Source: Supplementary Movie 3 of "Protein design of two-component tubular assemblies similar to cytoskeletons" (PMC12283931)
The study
The authors fuse each half of a heterodimeric peptide pair (M3L2 and p66α) to the C-terminus of PuuE, a four-fold symmetric bacterial protein from Pseudomonas fluorescens. The two purified proteins, PuuE-M and PuuE-p, are mixed to assemble into tubes (PuuE tubes), whose structure and mechanical properties are then examined. No cells are present.

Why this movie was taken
It is part of the mechanical characterisation of the tubes. Ready-made tubes were labelled with Alexa Fluor 488 succinimidyl ester, so the white signal on black is dye attached to protein. They were diluted into buffer containing 100 mM NaCl and 0.2% methylcellulose, which keeps them close to a passivated coverslip, and filmed by total internal reflection fluorescence microscopy (TIRFM) at about 25 °C. Single panel, one channel; 200 frames, 40 ms apart, about 8 s in total. Field of view 87 × 87 µm (about 0.17 µm per pixel); no clock or scale bar is visible in the first and last frames.

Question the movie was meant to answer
How do individual tubes behave, in position and in shape, over several seconds?

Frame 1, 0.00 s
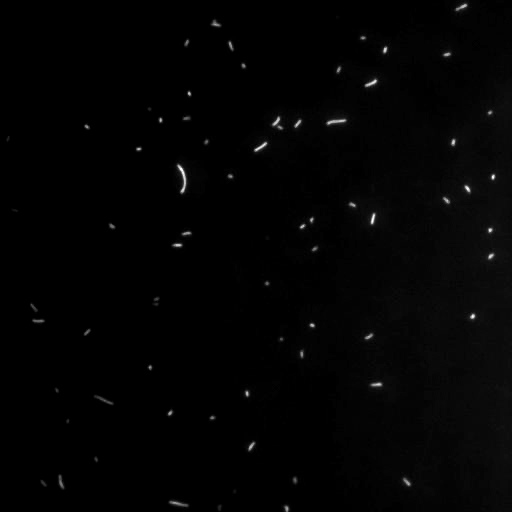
The objects here are protein tubes without cells, motors or an added energy source. Each is built from PuuE, a four-fold symmetric protein whose C-termini carry one half of a heterodimeric peptide pair; M3L2 on one building block pairs with p66α on the other, probably as a coiled coil, so the two proteins link alternately into a lattice that closes into a tube. Once made, the tubes should be driven only by thermal collisions with the buffer, aside from any flow. Methylcellulose crowds them toward the passivated glass, ideally without sticking, so they can slide, rotate and flex almost in two dimensions. The movie asks how far those collisions move and bend them, since the size of shape fluctuations relative to length reports bending stiffness.

At the start the tubes are sparse, separate and randomly oriented. Most are short, from diffraction-limited spots to rods of 1–2 µm, and several reach about 3 µm. These rods are mostly straight, as expected if they are short relative to their persistence length. The longest, about 5 µm, bows into a smooth arc with a radius near 4 µm. One frame cannot tell whether this is a passing thermal bend, built-in curvature or a shape held by surface contacts. Dimmer tubes need not carry less protein, because illumination looks uneven and evanescent excitation falls with height.

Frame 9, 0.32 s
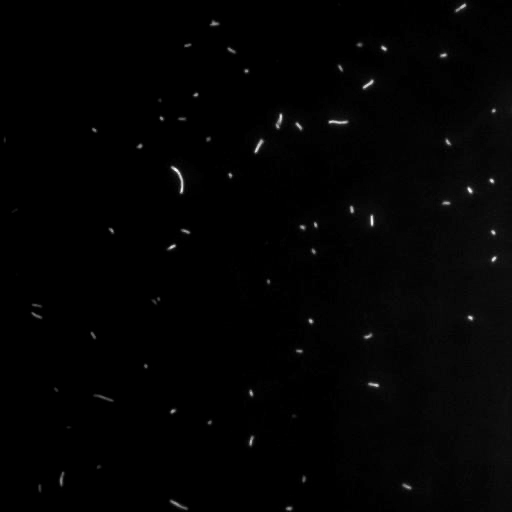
The tubes are diffusing freely in a thin layer at the glass. Over 0.32 s most short tubes shift by a few tenths of a micrometre to about 1.4 µm in differing directions, which fits thermal motion and argues against strong shared flow. Rotation depends on length, as expected because rotational drag rises roughly as length cubed. A rod of about 1.5 µm in the central cluster swings by nearly a right angle, while a neighbour of roughly 2.5 µm turns about 25° and the 3 µm rods mostly less. One short tube in the lower centre disappears, probably by rising out of the evanescent field.

The longest tube stays bent, but its lower end barely moves while its upper end shifts about 1 µm. Its lower half straightens and the bend shifts toward the upper half. It is therefore not rigidly held along its length, though one end could be tethered. Persistent curvature could still be intrinsic, or a slowly relaxing thermal bend.

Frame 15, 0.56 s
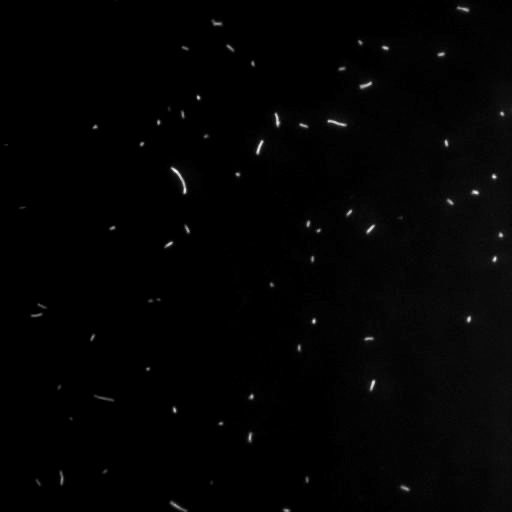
The tubes keep diffusing at random, with no shared drift. Two rods of about 2 µm turn gradually, one by about 40° and another nearly from horizontal to vertical, while a third swings well away and then back to near its starting angle. That reversal fits thermal rotation rather than flow or a motor. The rods of about 3.5 µm turn only some 5–15°, again showing how steeply rotational drag grows with length.

The longest tube opens into a shallower arc. This time its upper end stays nearly still while its lower end moves about 0.6 µm, so the earlier idea of a tether at the lower end looks weaker. The bend is partly relaxing, but it keeps the same direction, so some built-in curvature remains possible. Near the top, a short tube with a side projection moves as one unit, probably two tubes joined or touching. Faint spots appear and vanish, probably short tubes crossing the edge of the evanescent field.

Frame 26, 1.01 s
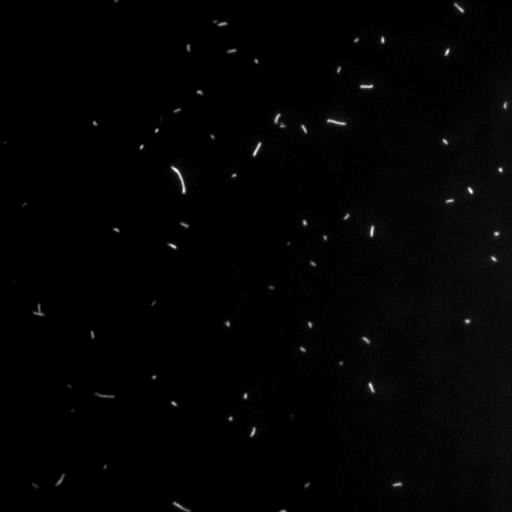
The longest tube's bend is fluctuating. It opens to a shallow arc around 0.85 s without straightening, the offset of its middle falling from about 0.6 to 0.4 µm, then bends again by 1.01 s, with the curvature now concentrated near its upper end. Recovering this way without stored energy or motors fits thermal flexing better than a frozen arc, but the bend stays on the same side, so some intrinsic curvature remains possible. A 3.5 µm tube at lower left also goes from nearly straight to gently curved. Most tubes under about 2 µm look straight as they turn, but the short rod of the upper-centre pair shows as a small arc from about 0.7 s, which is more bend than thermal kicks should hold in so short a tube. Another 3.5 µm rod, in the upper centre, hardly moves, perhaps partly held by the surface.

Contacts between tubes look short-lived. The short tube with a side projection resolves into a rod and a separate spot, so my suggestion that they were joined now looks wrong; they were probably only touching. The upper-central 2.5 µm rod also separates into a shorter rod and a spot, more likely two tubes parting than breakage, though breakage can't be excluded. At far left, two tubes now meet in a T, either touching or overlapping.

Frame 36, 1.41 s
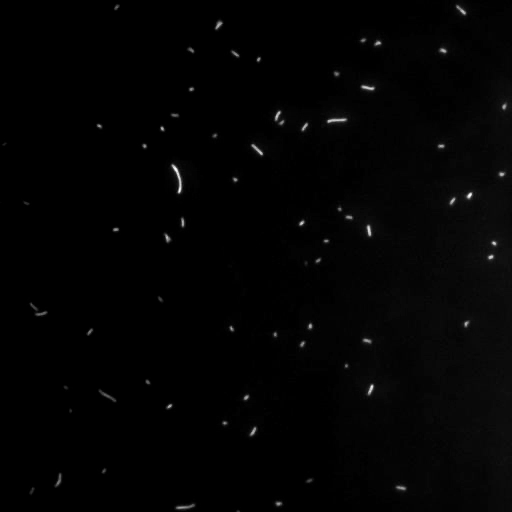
The tubes continue to diffuse freely, and their turning still depends on length. The rod of about 2.5 µm above the longest tube swings through roughly 75° while its centre stays almost in place; it turns slowly at first and faster after about 1.2 s, as an uncoordinated run of thermal kicks can do. The upper-central 3.5 µm tube turns only about 15°, but that makes my suggestion that the surface partly holds it less convincing, though a local pivot remains possible.

The 3.5 µm tube at lower left loses its gentle curve and straightens as it turns, so that bend was a passing thermal fluctuation. The longest tube instead keeps bending the same way: its lower end swings about 0.8 µm and curvature spreads more evenly along its length. Built-in curvature therefore remains a live explanation, alongside slow relaxation of a long filament.

At far left, the T opens into two tubes with a small gap, so they were touching or overlapping, not stably joined.

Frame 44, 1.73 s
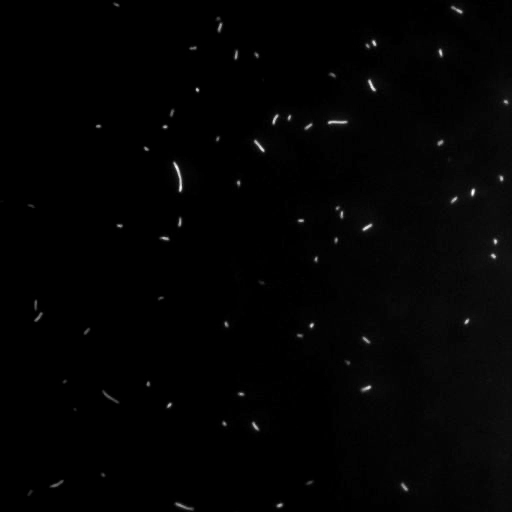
Thermal collisions keep turning the shorter tubes in both directions. Two bright rods of about 2 µm, at the right of the central group and below it, swing through roughly 70° and 50°, while the 3.5 µm tubes turn much less: the upper-central one only about 5°, the one at the bottom edge nearly 30°. The upper-central tube's low mobility again leaves open a weak surface contact, but chance could explain it too.

Brief contacts keep opening. A rod and a short tube in the upper centre meet in an L at 1.45 s, then separate until their centres are about 2.4 µm apart, and the two tubes at far left rotate in opposite senses, so neither pair is stably joined.

The longest tube relaxes to a shallower arc without reversing its bend. It is clearly flexible, but one-sided bending over under 2 s cannot separate built-in curvature from slow relaxation. The 3.5 µm tube at lower left regains a slight bow, consistent with continued thermal flexing.

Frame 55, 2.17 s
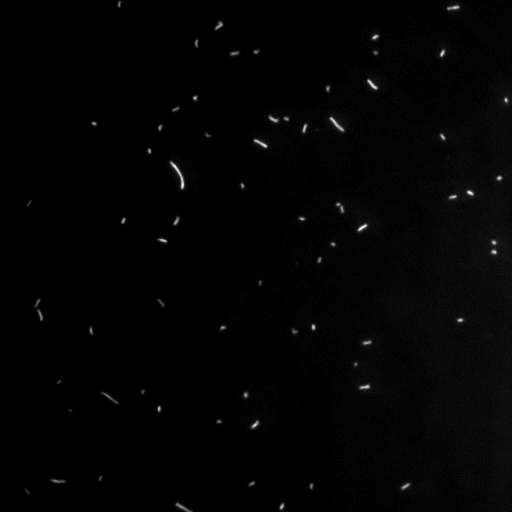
The upper-central 3.5 µm tube, long the least mobile, now turns by about 45°, mostly after 1.81 s, while its centre shifts less than 0.5 µm. My suggestion of a weak surface contact along it now looks unlikely; its earlier stillness was probably chance, although a pivot near its middle cannot be excluded. The bright 2 µm rod at the right of the central group steepens by 1.89 s and then swings back, and others near the bottom turn by roughly a right angle, as expected for undirected thermal torque.

The longest tube bends more strongly again, with curvature now concentrated in its lower half rather than near its upper end. The bend is therefore mobile along the tube, which fits thermal flexing, but its unchanged direction still permits built-in curvature. The lower-left 3.5 µm tube straightens again.

The short curved rod of the upper-centre pair flips its bend: around 2.1 s its bulge passes to the opposite side within about 80 ms, too fast for it to have turned half-way round in the plane. A curved tube rolling about its long axis would do this, and so could a thermal flip. The far-left pair nearly meets end to end again, without evidence of a lasting joint.

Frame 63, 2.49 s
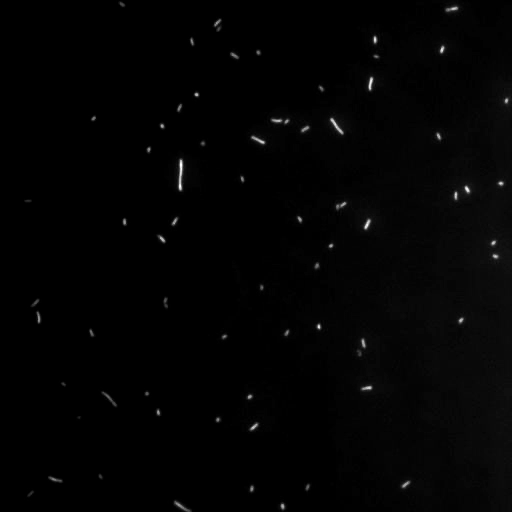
The longest tube loses its bend: its arc opens by 2.33 s, partly returns at 2.37 s, then is almost gone by 2.45 s, leaving a straight tube with a faint S-shape, its lower half already bent the opposite way. Large shape changes within about 80 ms weaken my idea that the arc was a slowly relaxing bend; repeated thermal kicking fits better. The near-straight, slightly S-shaped form also argues against strong fixed curvature, although a mildly curved tube rolling about its axis could look straight in projection. An S would be a shorter-wavelength bending mode, which costs more energy and should stay small.

The 2.5 µm rod above the upper-central 3.5 µm tube turns by roughly 55°, while that longer tube turns only a few degrees. In the central group, a rod and a short tube overlap into one bright spot around 2.3 s, then are distinct again by 2.49 s, still close. At mid-left, a faint kinked rod briefly resolves into two pieces; these lay apart at about 1.95 s before closing up, so they are two short tubes abutting, not one tube breaking.

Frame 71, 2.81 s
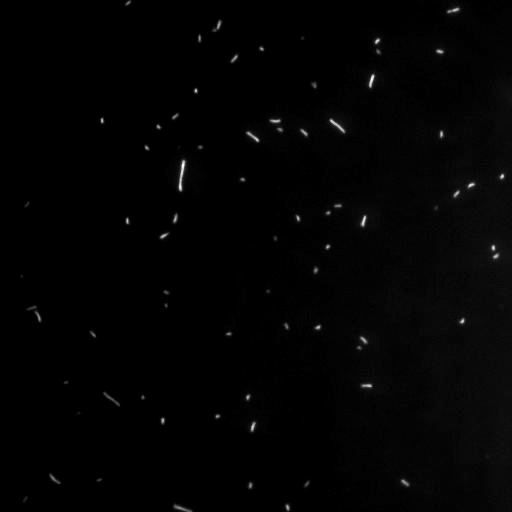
The longest tube's bend changes sides here. After its faint S-shape it bows modestly the opposite way by 2.69 s, its middle offset by about 0.3 µm, and is nearly straight again by 2.81 s; every earlier arc faced the other way, and the tube has tilted only about 5°. Thermal flexing about a nearly straight rest shape could reverse a bend like this. So could a curved tube rolling over, but its middle and ends stay equally bright, so it would have to roll while pressed flat rather than standing out of the evanescent field. The upper-central 3.5 µm tube also bows and straightens while turning roughly 13°, whereas a nearby rod of about 1.5 µm swings some 75° with little visible bending.

Shapes resembling branches come from passing encounters. In the upper centre, a 2 µm rod and a short tube close end to end at 2.53 s, form a Y by 2.61 s and lie apart again by 2.77 s. The central-group pair likewise merges into a line, folds into an L and separates to about 2 µm. Neither contact makes a lasting joint, so tube ends probably do not stick readily on this timescale. The mid-left pieces overlap again and then part by over 2 µm, as independent tubes would.

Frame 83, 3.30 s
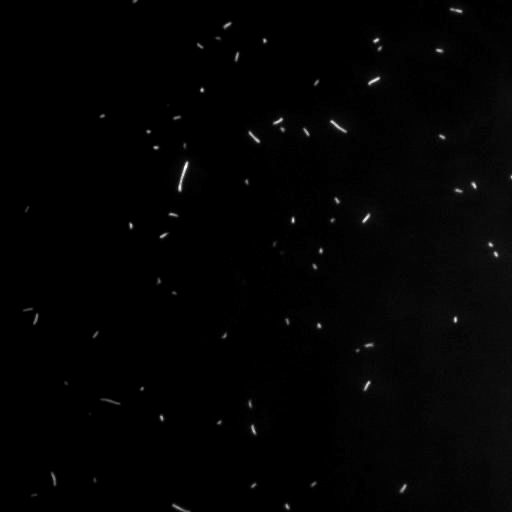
The longest tube goes through a whole bending cycle in about half a second, now on its new side. From a nearly straight, faintly S-shaped form, it bows into a clear arc by 3.06 s, holds it until about 3.22 s, then is nearly straight again by 3.30 s, turned by about 10°. The arc's middle is offset by about 0.7 µm, almost as much as in the early arcs that faced the other way. The tube can therefore bow strongly in both directions, as thermal flexing around a nearly straight rest shape would allow, with elastic and viscous forces damping each kick. A curved tube that has rolled over would look similar.

The upper-central 3.5 µm tube steepens with a slight bow, then swings back almost to its starting angle, and its faint bow passes to the other side by 3.30 s. Shorter rods turn further: one below the longest tube swings nearly a right angle.

In the central group, the short tube merges with its neighbouring rod, is lost from view, then reappears about 3 µm away, either by overlapping neighbours or by briefly leaving the evanescent field. Still no lasting joint forms.

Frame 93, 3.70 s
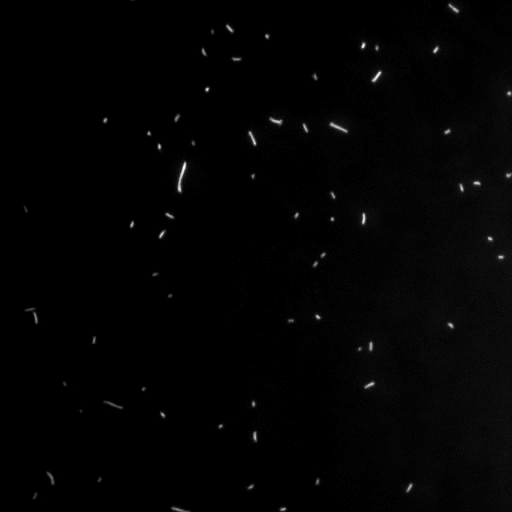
Thermal kicks now bend one tube both ways. The upper-central 3.5 µm tube sags slightly to one side until about 3.42 s, straightens by 3.50 s, bows faintly to the opposite side at 3.58 s and is nearly straight again by 3.62 s, turning only about 10° overall. Reversal of the bend supports fluctuation around a straight rest shape, although the bends are small and a mildly curved tube rolling about its axis could mimic them. The longest tube keeps flexing modestly, ending with its curvature mainly in the lower half, and stays on the side it has bowed toward since about 2.5 s.

Shorter rods mainly rotate: one of about 2 µm near the lower right of the group turns nearly a right angle, and the bright central rod swings about 40° to vertical. A dim rod of about 2.5 µm near the lower-left corner bows visibly, so shorter tubes can bend too.

In the upper centre, the rod and short tube meet again as a hooked shape, and the far-left pair nearly touches; given their earlier partings, these are probably passing contacts.

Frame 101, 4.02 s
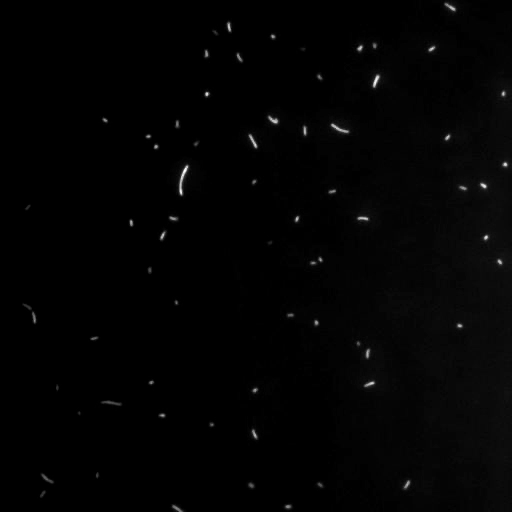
Thermal bending now works through several shapes in one tube: the upper-central 3.5 µm tube steepens by up to 20° until 3.94 s, with a faint S-shape near 3.86 s, then swings back to its starting angle and bows clearly by 4.02 s. The S-shape is slight, but it suggests that more than one bending mode is excited, with the longer-wavelength arc the larger, as expected for a stiff elastic tube. The longest tube re-bends by about 3.8 s and holds an arc with its middle offset by about 0.5 µm, strongest in the lower half, on the side it has kept since about 2.5 s. A bend held this steadily again raises built-in curvature.

Rotation dominates in shorter tubes. The bright 2 µm rod in the central group turns from vertical to horizontal, while the bright rod above passes vertical and then turns partly back.

The upper-centre rod and short tube stay at or near contact, and the far-left pair nearly aligns end to end. Their contacts may be longer-lived than I suggested, though proximity alone does not show a bond. A central spot fades, probably leaving the evanescent field.

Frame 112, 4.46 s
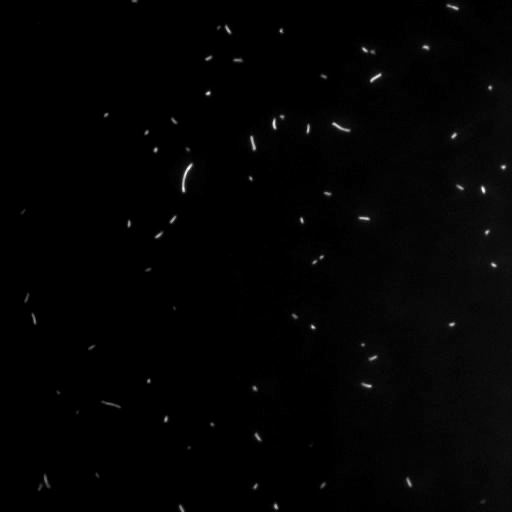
Both contacts I thought might be longer-lived have now opened, so these tubes still show no lasting joint. The upper-centre rod and short tube fold from a hook into a V by 4.10 s, come apart around 4.18–4.26 s and end with their centres nearly 2 µm apart. At far left, the upper tube swings through roughly 80° and opens a gap of about 2 µm from its partner, which hardly turns. Independent rotation like this argues against a stable bond.

The longest tube opens to a shallow arc around 4.22 s, then bends again by 4.38 s, with its curvature now mainly in the upper half. The upper-central 3.5 µm tube likewise straightens by about 4.10 s and regains a clear bow by 4.46 s at almost its starting angle. Thermal flexing explains these cycles. Within this interval each tube returns to the side it left, although both have bowed the other way earlier, so any built-in curvature must come with some way of turning over, such as rolling.

The bright central rod tilts one way, then the other, and returns to near horizontal, again undirected rotation.

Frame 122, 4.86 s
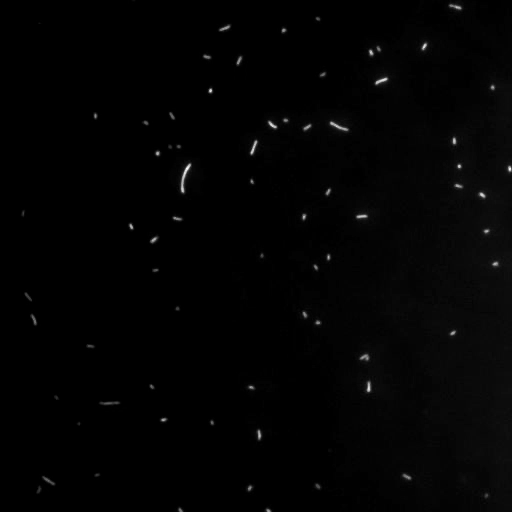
Thermal torque can turn a short tube a long way in one direction by chance. The upper far-left tube, about 1.6 µm long, rotates steadily through horizontal by roughly 110° in 0.4 s while its centre hardly moves, and its 2 µm neighbour turns only slightly. A fluid vortex or motor is not needed: nearby tubes turn by different amounts, and the bright central rod tilts about 25° by 4.74 s and swings back.

The longest tube flexes only modestly, ending as an even arc on the side it has held since about 2.5 s. The upper-central 3.5 µm tube flattens around 4.66 s, bows again by 4.78 s and relaxes slightly. These repeated returns keep mild built-in curvature possible, whereas the lower-left 3.5 µm tube turns about 17° and straightens.

A compact bright spot appears near the right side by 4.74 s, probably a short tube diffusing into the evanescent field. At lower right, a rod and a short tube now meet as a hook, too recently to judge as a joint.

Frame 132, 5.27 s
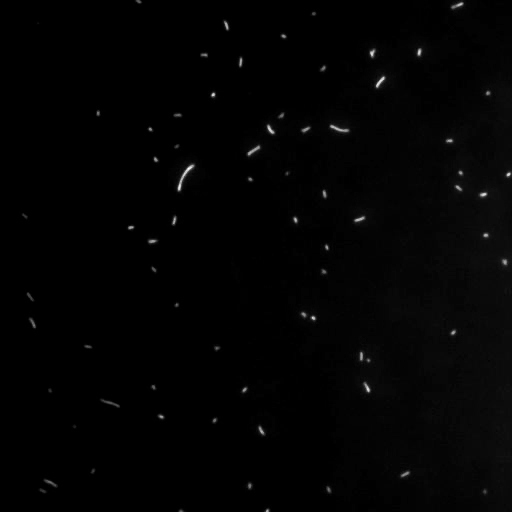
The clearest sign of built-in curvature is a short tube. A rod of about 2 µm beside the 2.5 µm tube stays curved the same way in every frame, and it has kept that bend while turning since about 2.2 s. A free bend relaxes far faster in a shorter tube, so this one is probably intrinsic, or two pieces joined at a slight angle. The longest tube bows most strongly near 4.98 s, opens to a shallower arc by 5.19 s and bends slightly again by 5.27 s, turning about 15° and staying on the side it has held since about 2.5 s. The upper-central 3.5 µm tube keeps its bow throughout.

Rotation remains undirected: the 2.5 µm tube steepens by about 15°, then swings back by about 50° to end well past its starting angle, and the upper far-left tube stops its long rotation, approaches vertical and returns. The lower-right hook opens into a separate rod and spot, another passing contact, while an upper-right pair newly meets in a Y.

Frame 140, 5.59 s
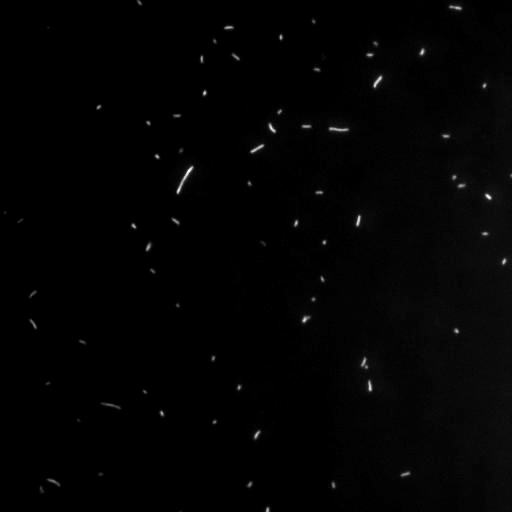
The longest tube can lose a large bend very quickly. It opens slightly at 5.31 s, bows strongly again by 5.47 s, then is almost straight by 5.55 s and stays so at 5.59 s. Elastic recovery against viscous drag, helped by new thermal kicks, can therefore act within about 80 ms. That makes slow relaxation a poor explanation for seconds of one-sided bending. Thermal flexing around a mildly curved rest shape fits better, provided the tube can turn over, for instance by rolling, to give the change of side at about 2.5 s. The upper-central 3.5 µm tube also flattens while turning about 10°. In contrast, the curved 2 µm rod keeps its bend and direction, still suggesting a built-in kink or angled joint.

Rotation stays erratic: the bright central rod turns about 65° by 5.47 s, then pauses. The upper-right Y separates by about 2 µm, another passing contact. Two short tubes merge in the lower centre, and the lower-right rod and spot meet again; neither contact yet shows a bond.

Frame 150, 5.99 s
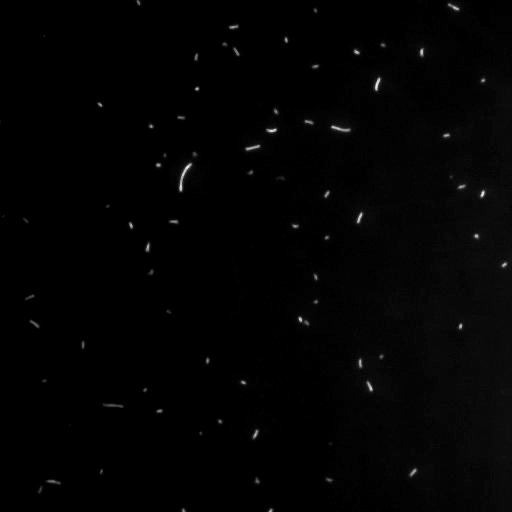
A thermally driven tube can carry its bend with it, and the curved 2 µm rod now shows this well. It turns by roughly 55° to near horizontal, overshoots slightly at 5.91 s and swings back, yet the bend stays on the same side of the rod. A passing thermal bend in so short a tube should have relaxed, so this strengthens the case for built-in curvature or an angled joint; the images cannot tell which.

The longest tube re-bends within about 80 ms, holds an arc to 5.87 s, nearly straightens at 5.91 s and bows again by 5.99 s, mostly in its upper half. The bend returns to the side it has held since about 2.5 s, which fits thermal flexing around a mildly curved rest shape, though a straight rest shape is not excluded. The upper-central 3.5 µm tube tilts about 10° and bows more, while the lower-left one straightens.

Both recent contacts open: the lower-centre pair resolves into two tubes about 1.3 µm apart, and the lower-right spot moves nearly 4 µm from its rod. Neither formed a lasting joint.

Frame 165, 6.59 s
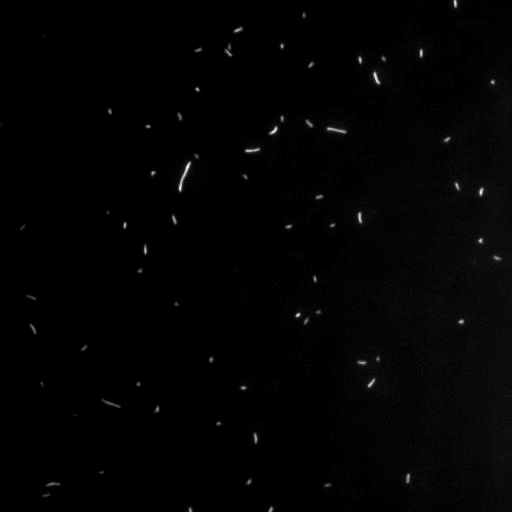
Thermal torque turns one short tube almost halfway round. The 1.6 µm rod just left of the upper-central 3.5 µm tube rotates about 150° in one sense over 0.6 s, while its long neighbour tilts only a few degrees. The bright central rod instead passes vertical to the opposite tilt and swings back, so no shared torque is acting.

The longest tube loosens its bow by 6.11 s, re-bends by 6.39–6.51 s with curvature mainly in its lower half, then nearly straightens within 80 ms. The upper-central tube also flattens, bows and straightens. Each bend returns to the side it left, as flexing around a mildly curved rest shape would give, though half a second is too short to exclude a straight one. The curved 2 µm rod swings back and forth by up to about 50° yet keeps its bend, which again looks built in.

A dim short tube reaches the longest tube's upper end by about 6.03 s, hovers at or near it until about 6.5 s and then begins to drift off, another contact without a joint. The touching lower-centre pair has parted to nearly 2 µm, while a rod and short tube near the top now meet, too recently to judge as a joint.

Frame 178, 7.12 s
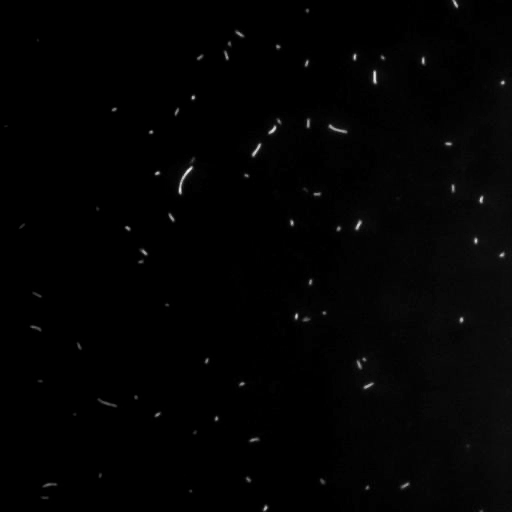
Thermal bending is abrupt here: the longest tube stays nearly straight, with only a faint bow, until 7.04 s, then forms a clear arc by 7.12 s, on the side it has held since about 2.5 s. The upper-central 3.5 µm tube does the same within the same 80 ms, after staying almost straight since 6.59 s. The two arcs face different ways and the tubes lie more than 20 µm apart, so coincident thermal kicks explain this better than a shared flow. The longest tube's roughly half-second spent nearly straight suggests that any built-in curvature is mild, though rolling of a curved tube is not excluded. The lower-left 3.5 µm tube also bows.

Rotation is just as uneven. The 1.6 µm rod beside the upper-central tube turns gradually, then swings about 55° to vertical in the last 80 ms, and the 2.5 µm tube steepens by a similar angle, mostly after 6.83 s.

The rod and short tube touching near the top part to about 2 µm, again a passing contact. The dim tube near the longest tube's upper end drifts about 2 µm off by 6.67 s and is back beside it by 7.04 s, and the lower-right rod and spot come close again.

